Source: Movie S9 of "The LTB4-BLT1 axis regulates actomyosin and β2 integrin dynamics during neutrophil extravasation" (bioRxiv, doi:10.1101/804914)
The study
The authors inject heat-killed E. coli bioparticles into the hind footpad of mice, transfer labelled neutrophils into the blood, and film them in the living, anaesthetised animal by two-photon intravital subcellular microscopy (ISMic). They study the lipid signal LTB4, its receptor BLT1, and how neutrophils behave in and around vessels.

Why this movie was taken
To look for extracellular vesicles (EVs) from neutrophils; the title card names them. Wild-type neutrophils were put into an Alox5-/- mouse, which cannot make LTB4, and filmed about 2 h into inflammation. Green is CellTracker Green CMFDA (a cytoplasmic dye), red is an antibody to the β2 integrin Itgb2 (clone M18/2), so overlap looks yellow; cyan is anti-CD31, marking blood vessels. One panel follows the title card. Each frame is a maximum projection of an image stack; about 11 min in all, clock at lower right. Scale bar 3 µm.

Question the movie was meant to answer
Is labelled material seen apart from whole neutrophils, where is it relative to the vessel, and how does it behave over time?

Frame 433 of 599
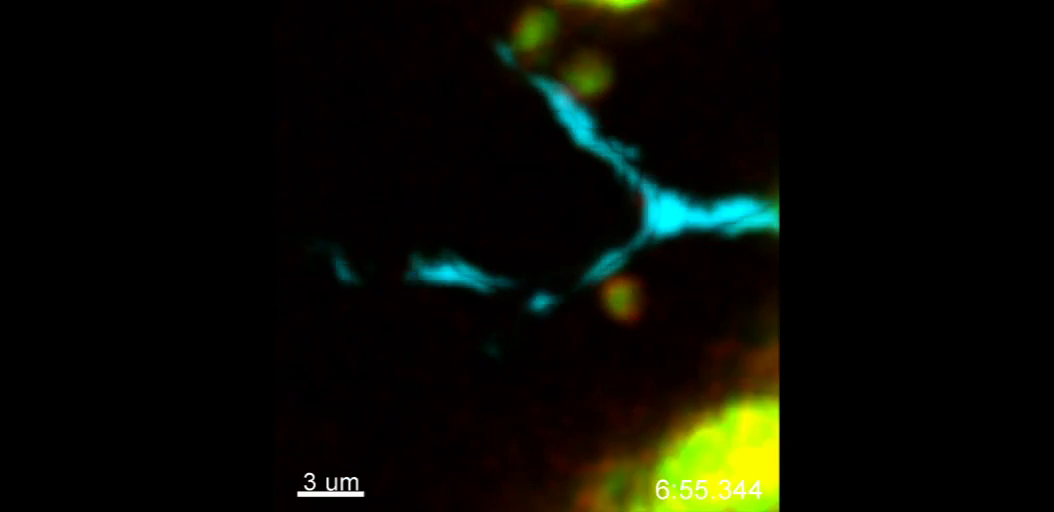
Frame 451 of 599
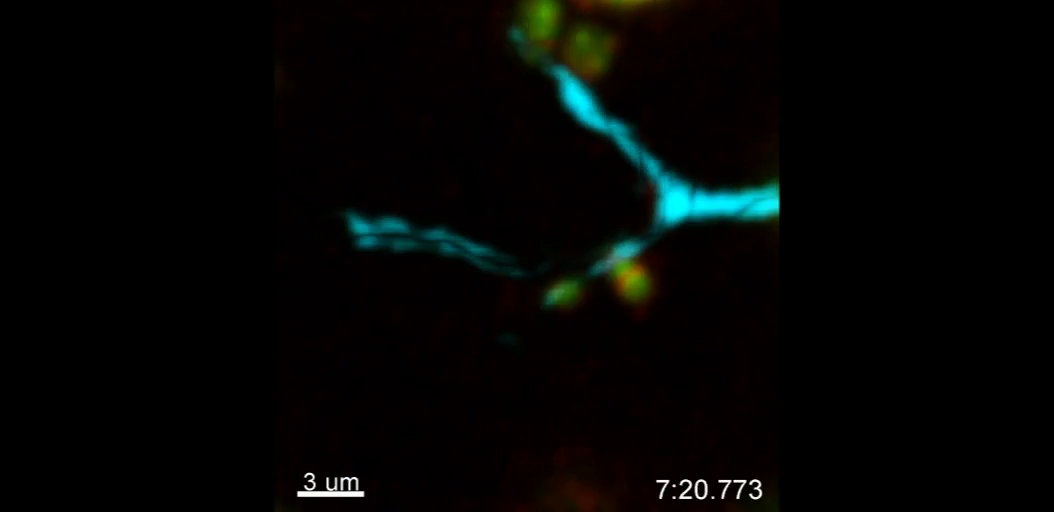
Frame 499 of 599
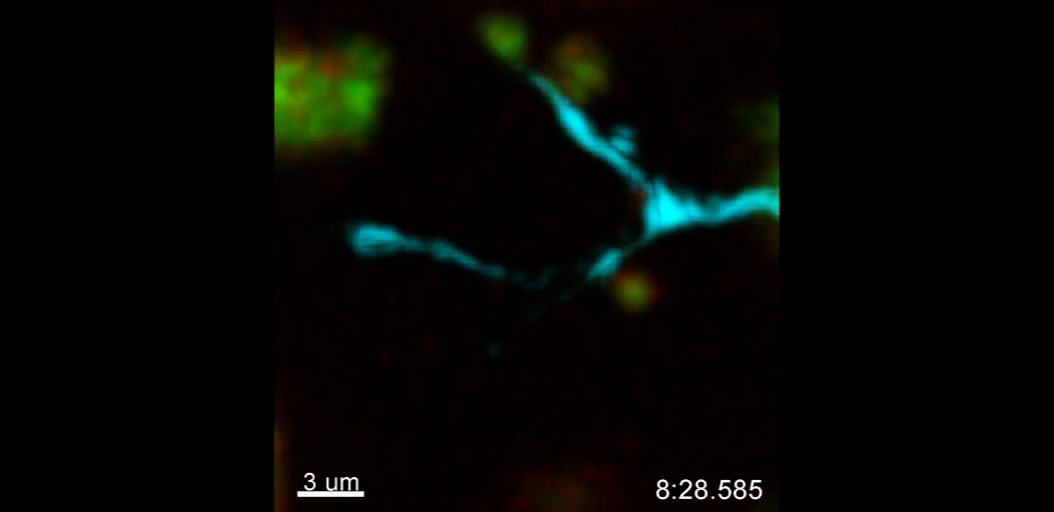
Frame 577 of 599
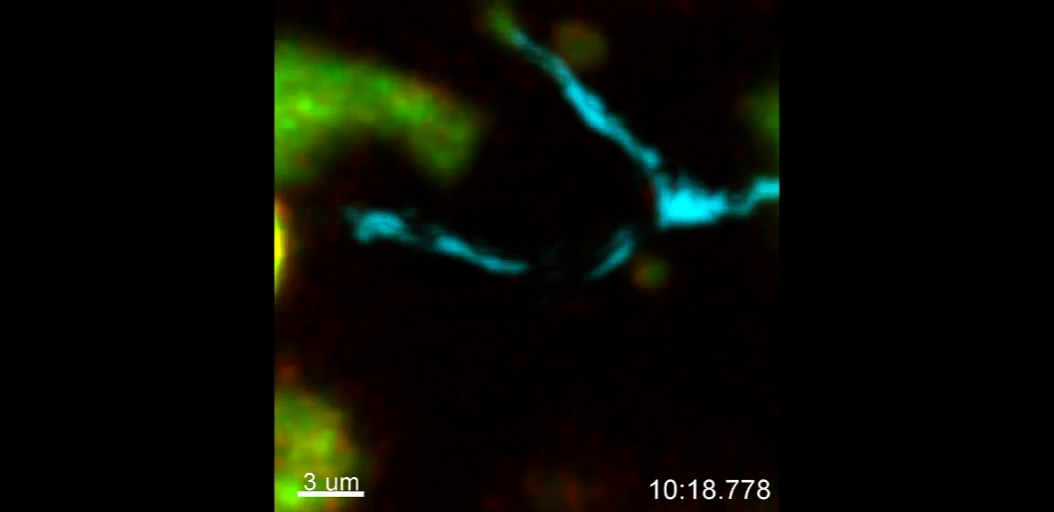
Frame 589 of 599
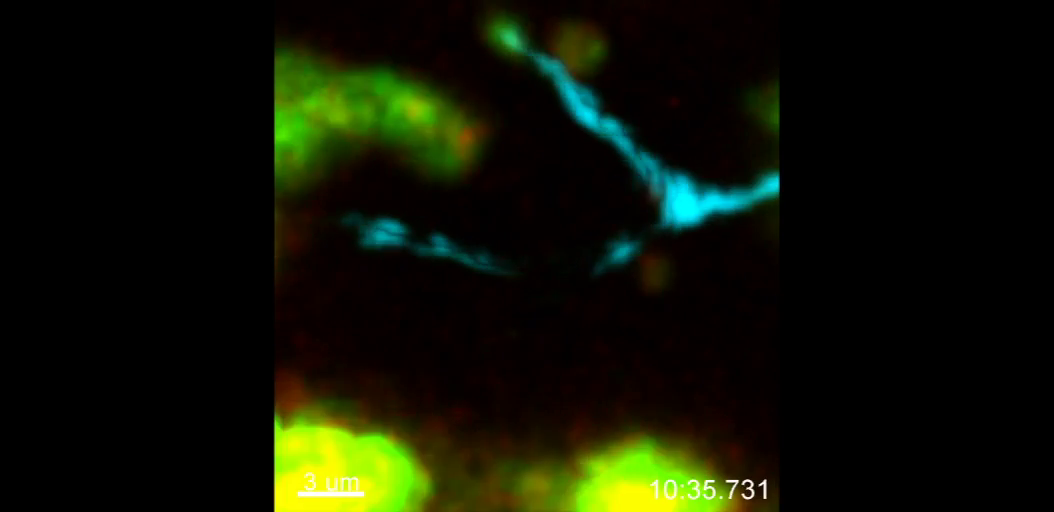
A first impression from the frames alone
An Itgb2 cap repeatedly returns on the wall-facing side of a lingering body. Seen: Itgb2 is concentrated on the side near the wall at 5:56, 6:21, 7:29 and 7:54, becomes more even around 8:28, and is wall-facing again at 10:44. CMFDA fills the opposite part. Free tumbling should put the cap at random angles, so repeated return to the same side suggests a held body with a polar adhesive membrane patch. Known: β2 integrins bind endothelial ligands such as ICAM-1. Inference: integrin may cluster reversibly at a contact in a body that probably lacks a nucleus, or the body may have kept the polarity of a torn neutrophil tail. Rocking, depth change and the few clear time points are alternatives.

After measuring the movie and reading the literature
One neutrophil fragment keeps integrin side wallward
One neutrophil-derived body about 1.4 micrometres wide, beside an inflamed vessel wall, had more β2-integrin signal on its wall side in 33 of 35 time points over about five minutes, even while creeping about 2 micrometres along the wall; three other bodies in the movie showed this weakly, now and then, or not at all, and whether the integrin holds it there was not tested.

Tests that would show what holds this body (integrin activation, ICAM-1 blockade, Itgb2-deficient donors, 3D cap angle) cannot be run on a projected movie. What follows concerns one body; mechanism is untested.

The body, about 1.4 µm wide, carries neutrophil cytoplasmic dye and anti-Itgb2 antibody and stays beside the lower CD31 arm for about five minutes. The first reader saw a cap that 'repeatedly returns' to the wall side. Measured at 35 time points, it hardly leaves: the integrin fraction is higher on the wall half in 33/35, the dipole is within 60° of the wall normal in 31/35, and the integrin peak is wallward of the dye peak in 35/35. Two time points, with weak dipoles, face away.

Controls support a real but possibly inflated effect. It survives with no cyan correction and with cyan pixels excluded. A 1-pixel channel shift leaves 32/35 wallward; 2 pixels leave 28/35 and less than half the contrast. The 3 pixels needed to remove it would give the upper-left body a polarity it lacks, and three separate round objects shift the opposite way.

The other bodies count against a general rule. The upper-right body is wallward in 24/39 and the upper-left in 18/39; an earlier single body is wallward in 13/15 with a third of the contrast. Strong polarity is thus 1 of 4, in the body picked for showing it.

The body moves about 2 µm along the arm, then slows. Rolling without slip should turn it about 160°; undoing such a turn makes its angles less consistent (R 0.39 against 0.76), so full in-plane rolling does not fit. It did turn about 40° the rolling way over the first four points before turning back, and quarter rolling fits the first five points equally well. 'Mostly slides' is the limit of the claim; out-of-plane rotation is untested.

The paper shows Itgb2 at endothelial contacts of whole arrested neutrophils (Fig. 3D), says large EVs roll and tether, and appears to mark this body in Fig. 5C without noting a cap. Its model, Fig. S4, draws EVs at the wall with ITGB2 on the wall side. The arrangement is therefore the authors' own proposal; I found no measurement of it. Unchanged EV numbers from Itgb2-/- neutrophils argue against a simple need for Itgb2. Nearest outside paper opened: PMC6456621, on active LFA-1 at the tails of whole neutrophils.

Conclusion: stable wall-facing polarity is seen in one body and agrees with the authors' cartoon. Being held is likely, integrin tethering plausible, reversible clustering unsupported. A wedged integrin-rich particle or inherited tail polarity remains possible. Scoring the authors' 60 EVs in their z-stacks would settle generality.

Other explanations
1) Red/green misregistration as the whole cause: about 7%. A shift of 1-2 px could supply a third to a half or more of the contrast, but the full 3 px would mis-polarise the upper-left body and three round objects shift the other way. 
2) Cyan bleed or over-subtraction: about 3%; effect stays with no subtraction and with cyan pixels excluded. 
3) A separate small Itgb2+ particle or wall remnant between body and wall, or a vesicle cluster: about 15%; 0.39 µm peak separation is near the optical limit, and the authors also could not tell single bodies from clusters. 
4) Passive polarity from a torn tail, orientation fixed by flow or by a tether that need not be Itgb2: about 30%, overlapping the best explanation; wall-facing and fixed-in-space cannot be separated for this body. 
5) Chance orientation of a freely tumbling body: under 5%, though this one was picked from four. 
6) The cyan line seen partly as an endothelial junction, so 'junction-facing': possible from a projection; the authors draw it as the lumen/perivascular boundary.

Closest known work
Nearest is the source preprint 10.1101/804914 (passages and figures opened): Itgb2 at endothelial contacts of whole arrested neutrophils (Fig. 3D), tethered Itgb2+ EVs (Fig. 5C), and a model with EVs bound to the wall through ITGB2 (Fig. S4). Left as new: a time-resolved measurement of this arrangement in one EV, and its failure to turn as rolling predicts. 
PMC6456621 (passages opened): high-affinity LFA-1 at the trailing edge of extravasating neutrophils that leave microparticles; whole cells, abluminal side. 
PMC10897202 (passages opened): neutrophil EVs adhere to or roll on endothelium in endotoxaemia; no integrin polarity in passages read. 
PMC7806483 (passages opened): neutrophil trails need integrins to form and carry CD18/CD11b; no wall orientation in passages read. 
PMC10431918 (passages opened): integrins and CD31 at the uropod; whole cells. 
PMC8397541 (search entry only): Mac-1 clustering starts EV release. 
Ten searches (14-16, 22, 23, 25-27, 31, 32) showed no polar integrin patch on an intravascular neutrophil EV; open-access PMC only. The J Cell Biol 2020 version was not opened.

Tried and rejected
'Repeated return' of the cap: rejected, wallward in 33/35. Misregistration as whole cause: tested by shifts on four bodies and separate round objects; not enough, but it may inflate the size of the effect. Cyan subtraction: rejected. Red on bare CD31: low (median 0-1, 90th percentile 12-15), may add a little when the body is dim (peak red 50-70 late). General property of these bodies: rejected, 1 strong of 4. Full in-plane rolling: does not fit; quarter rolling early on not excluded. An early centroid version gave R 0.50-0.52 and was replaced by the cyan-excluded dipole. The f183-213 points of the early-body track were dropped: three wallward points belong to f183-195, and the f201-213 seeds, not wallward, probably caught another object; including all gives 15/21. Whole-frame cyan registration was replaced by junction matching. My first version gave the body as about 2 µm; measured FWHM is 1.4 µm.

